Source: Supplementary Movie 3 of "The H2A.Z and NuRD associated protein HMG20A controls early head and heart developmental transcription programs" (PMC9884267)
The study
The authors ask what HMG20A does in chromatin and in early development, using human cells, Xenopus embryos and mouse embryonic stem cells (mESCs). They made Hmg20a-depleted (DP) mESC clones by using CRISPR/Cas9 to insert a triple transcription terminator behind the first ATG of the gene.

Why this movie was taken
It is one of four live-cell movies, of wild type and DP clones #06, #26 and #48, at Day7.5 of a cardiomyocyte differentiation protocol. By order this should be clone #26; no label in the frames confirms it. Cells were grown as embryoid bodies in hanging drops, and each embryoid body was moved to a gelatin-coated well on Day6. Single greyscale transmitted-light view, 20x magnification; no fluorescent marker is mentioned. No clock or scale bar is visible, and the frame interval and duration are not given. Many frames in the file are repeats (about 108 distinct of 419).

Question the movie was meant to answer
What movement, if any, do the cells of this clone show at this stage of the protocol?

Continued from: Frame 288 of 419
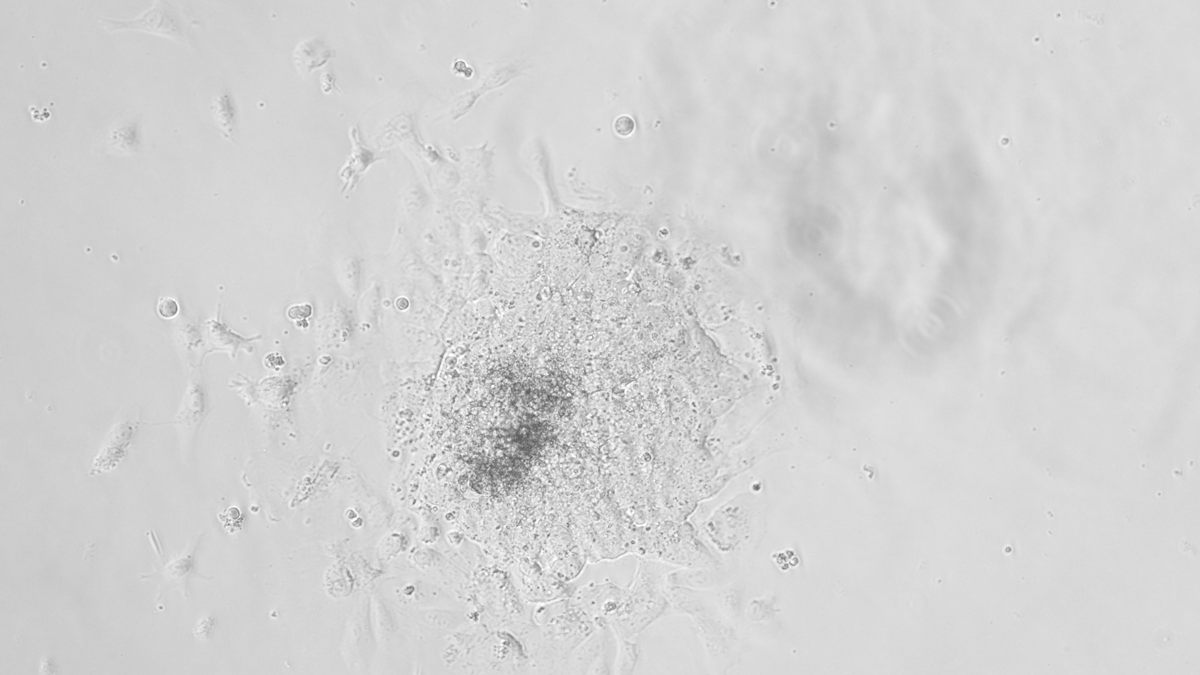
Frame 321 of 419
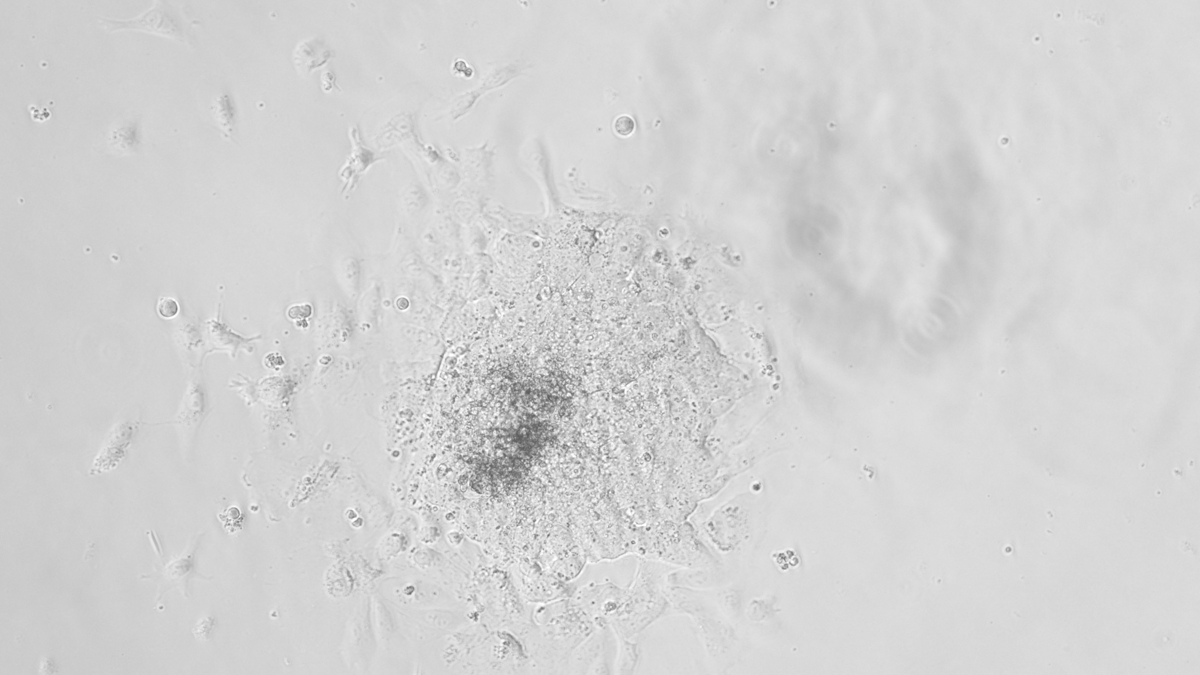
The embryoid body still does not beat. The core, the scalloped sheet and the outlying spindle-shaped and branched cells keep their positions and shapes. The tailed doublet and small specks creep a little further without pulling any attached neighbour along. About three-quarters of the recording has now passed without a visible contraction.

Any steady tension in the sheet is inferred from the scalloped edges alone. Stillness is compatible with it but does not test it, since a sheet under balanced load and a slack, firmly attached sheet would look alike here. What the quiet does argue against is a repeated rise and fall in force from a sizeable, electrically coupled cardiac patch. This HMG20A-depleted embryoid body has probably not reached coordinated beating at this stage, but one quiet embryoid body cannot show whether that is a block, a delay or ordinary variation.

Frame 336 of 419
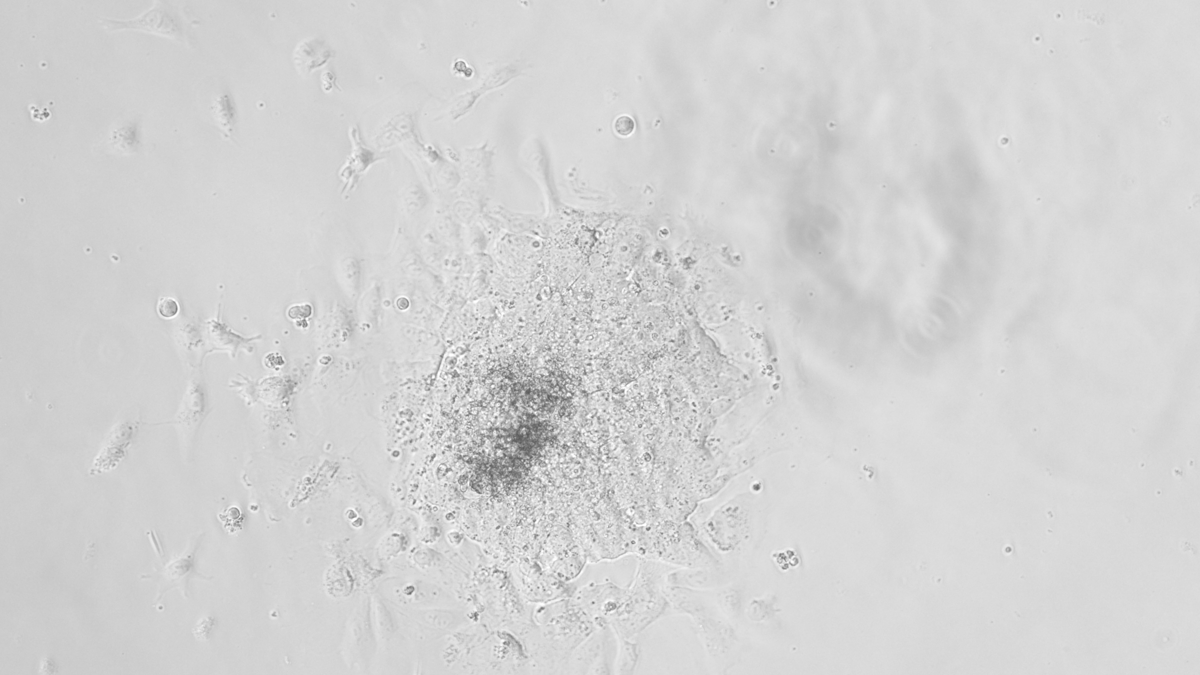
The embryoid body stays at rest, with no shortening or recoil. On the side where the thin, flat outgrowth runs from the core toward the branched cells, the cells keep their shapes. The round cells resting among them stay in place too, although this outgrowth would probably carry a pull from the core outward.

The branched cells also keep the same extensions they had early in the recording. In other crawling cells, the leading edge visibly advances or ruffles within minutes, so the lack of change after four-fifths of the recording probably means it spans seconds to perhaps a minute or so, unless these cells are simply not migrating. A short recording would still reveal steady beating by a sizeable patch, but could easily fall within a pause of an irregular, newly started one. The quiet therefore remains evidence against regular coordinated contraction in this HMG20A-depleted embryoid body, not against cardiac identity.

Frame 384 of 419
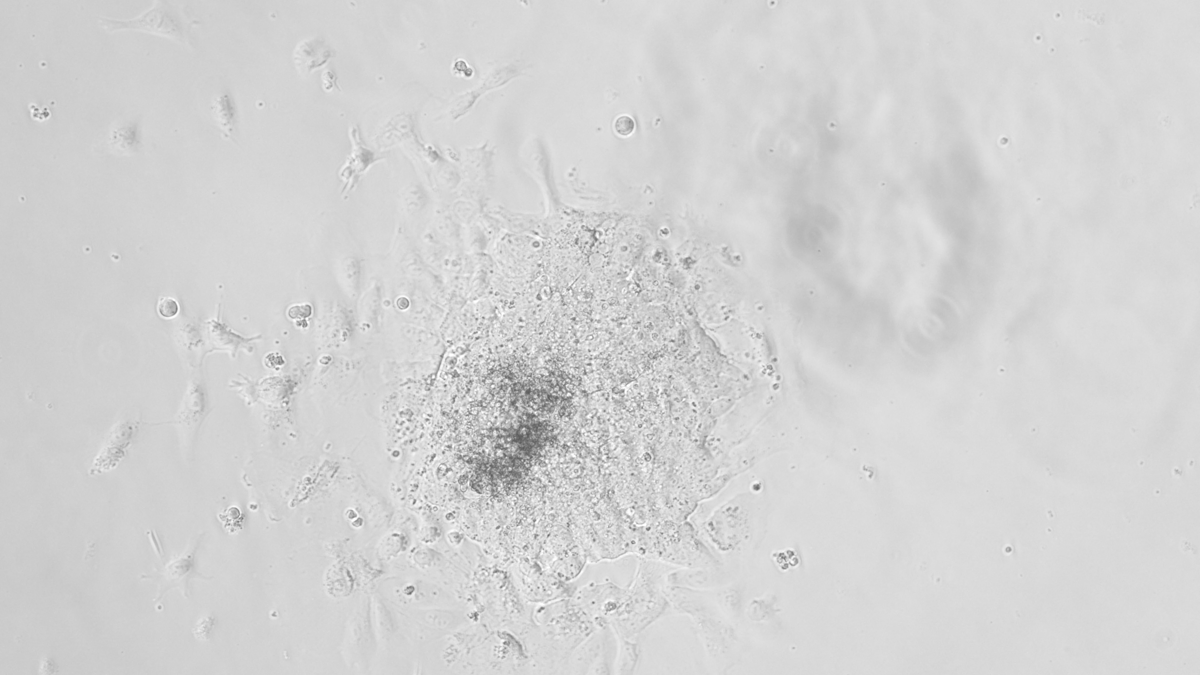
The embryoid body still does not beat, and over nine-tenths of the recording has now passed. The thick core, the granular sheet around it and the scalloped margin keep the same outlines and spacing. No part shortens and recoils, and the outlying branched cells are not tugged.

Visible beating needs several things at once: sarcomeres, calcium release to activate them, a pacemaker to trigger it, and enough coupled cells to move their neighbours. Lack of any one would leave the tissue this still, so the quiet shows only that the whole chain is not delivering visible force here. HMG20A depletion could probably act well upstream, when cells leave pluripotency or enter mesoderm, or later during cardiac maturation. Telling these apart would need stage-specific gene expression, sarcomere staining or calcium imaging, alongside wild-type embryoid bodies at the same stage.

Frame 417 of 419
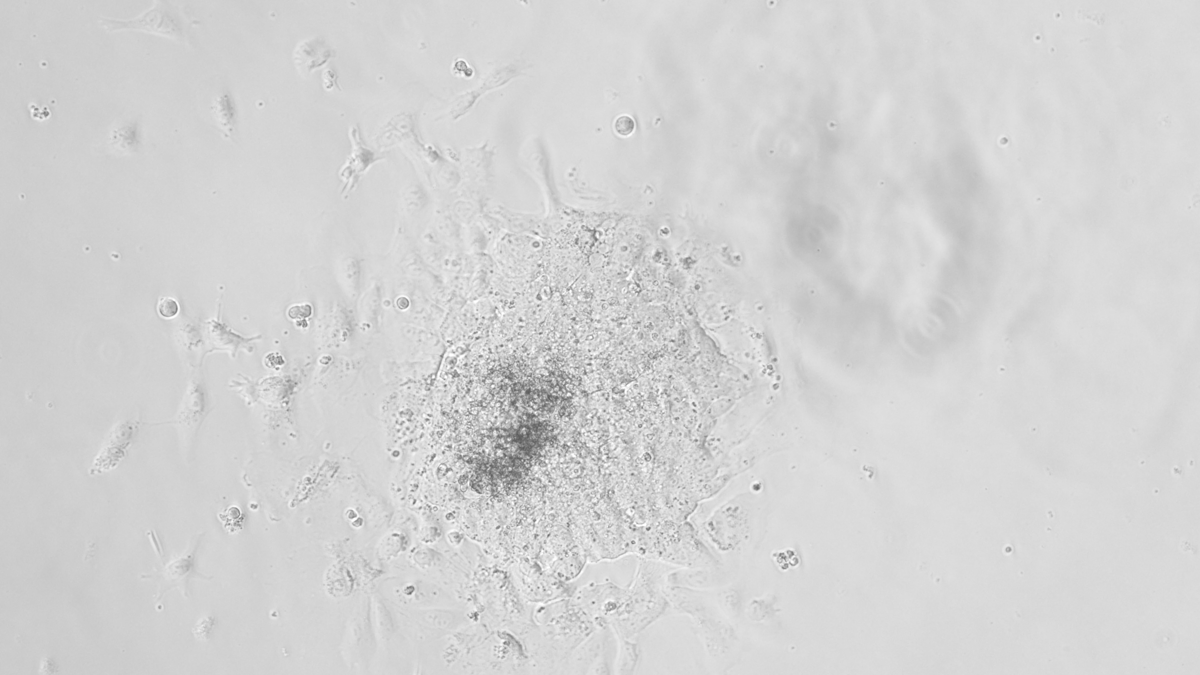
The embryoid body reaches the end of the recording without a visible beat. The core's grain, the sheet's folded margin and the attached cells keep their spacing, so no patch of cells is delivering a rise and fall of force that its neighbours can feel. Loose bodies have meanwhile crept on: the tailed doublet has moved about half its length since frame 1 and one grape-like cluster about a tenth of its width, mostly in a shared direction that suggests slow flow in the medium. That slow movement shows time passing while the tissue stays still.

For the question the movie was meant to answer, the attached cells of this HMG20A-depleted clone show neither contraction nor measurable crawling here. They have still attached and spread, so whatever depletion does, it has not prevented adhesion and outgrowth in this embryoid body. That makes a general failure of the culture less likely, and a lack of coordinated cardiac activity probable.

In the wild-type movie of this stage, by contrast, two thick embryoid bodies shorten and relax repeatedly, about eight or nine times each over a clip of similar length. The movies of the other two depleted clones show no beat either, which makes a chance pause in all three a weaker explanation. Many embryoid bodies per clone would still have to be counted to tie the quiet to HMG20A.

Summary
A mouse embryonic stem cell embryoid body, probably HMG20A-depleted clone #26, has attached to gelatin by Day7.5. Its cells have spread into a sheet around a small thick core, with spindle-shaped and branched cells beyond the edge. Spreading relies on substrate adhesion and the cytoskeleton. Beating would additionally need sarcomeres, calcium release, a pacemaker and electrical coupling, so that one patch shortens rhythmically and tugs its neighbours. From frame 1 to frame 417, the core, scalloped margin and attached outlying cells keep their shapes and spacing, with no shortening or recoil. No crawling of attached cells is measurable either, so the recording is probably short, although non-migrating cells would look the same. Loose material does move: specks, some grape-like clusters and a tailed doublet creep mostly in one general direction, the doublet by about half its length, probably in slow flow of the medium. Time therefore passes between the images, and the stillness of the tissue is not merely a repeated picture. Real duration is unknown. If the wild-type movie was captured at the same rate and beats at the 30 to 40 per minute reported for other day 7 to 8 cultures (PMC5059139, PMC10814988), this clip would last roughly 13 to 22 seconds.

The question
The cells of this clone show no visible contraction and no measurable migration; only loosely attached bodies drift. Frames 1, 126, 251, 321 and 417 show this best, because the core and sheet match across almost the whole recording, and the distinct images between them show no transient pull. The study's wild-type movie of the same stage shows what was to be expected: two thick embryoid bodies each shorten and relax about every 40 to 50 frames, eight or nine times in 388 frames. Beating at that pace would have recurred many times here if the capture rate was similar. The movies of the other two depleted clones are also without a beat. The movie thus argues clearly against regular beating by a sizeable patch in this field, but with about 108 distinct images and no time scale, it cannot exclude rare beats, twitches hidden deep in the core or a long pause. It also cannot show whether cardiac cells are absent, immature or silent: in the mouse embryo, slow calcium oscillations precede the first contractions (PMC5059139), so a still tissue may already hold cardiac precursors. One field per clone cannot by itself assign the quiet to HMG20A loss; that requires many embryoid bodies of each genotype.

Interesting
First, the separate spindle-shaped and branched cells lie mostly on one side of the sheet. They could be mesenchymal cells that left the aggregate in a preferred direction, or cells seeded there as it settled. Their uneven placement is clear but its origin is uncertain; imaging from transfer onward, with staining for vimentin, E-cadherin and lineage markers, would tell.

Second, this embryoid body has flattened almost completely, whereas the two in the wild-type movie keep large thick masses, and those masses are what beat. HMG20A loss could leave too few cells to build a thick cardiac region, or this may be ordinary variation in size and spreading. Confidence is low with so few embryoid bodies; measuring size before transfer and thickness afterwards across many, with cardiac troponin T staining, would separate these.

Third, round single cells and grape-like clusters surround the outgrowth. They could be dying cells, possibly from failed differentiation, or ordinary shedding after transfer. Some creep with the specks while others stay fixed, so they differ in how firmly they are held, but this does not show which are dying. Confidence is low because round mitotic or loosely attached cells can look similar. Annexin V, cleaved caspase-3 and phospho-histone H3 staining, counted against wild type, would separate these.

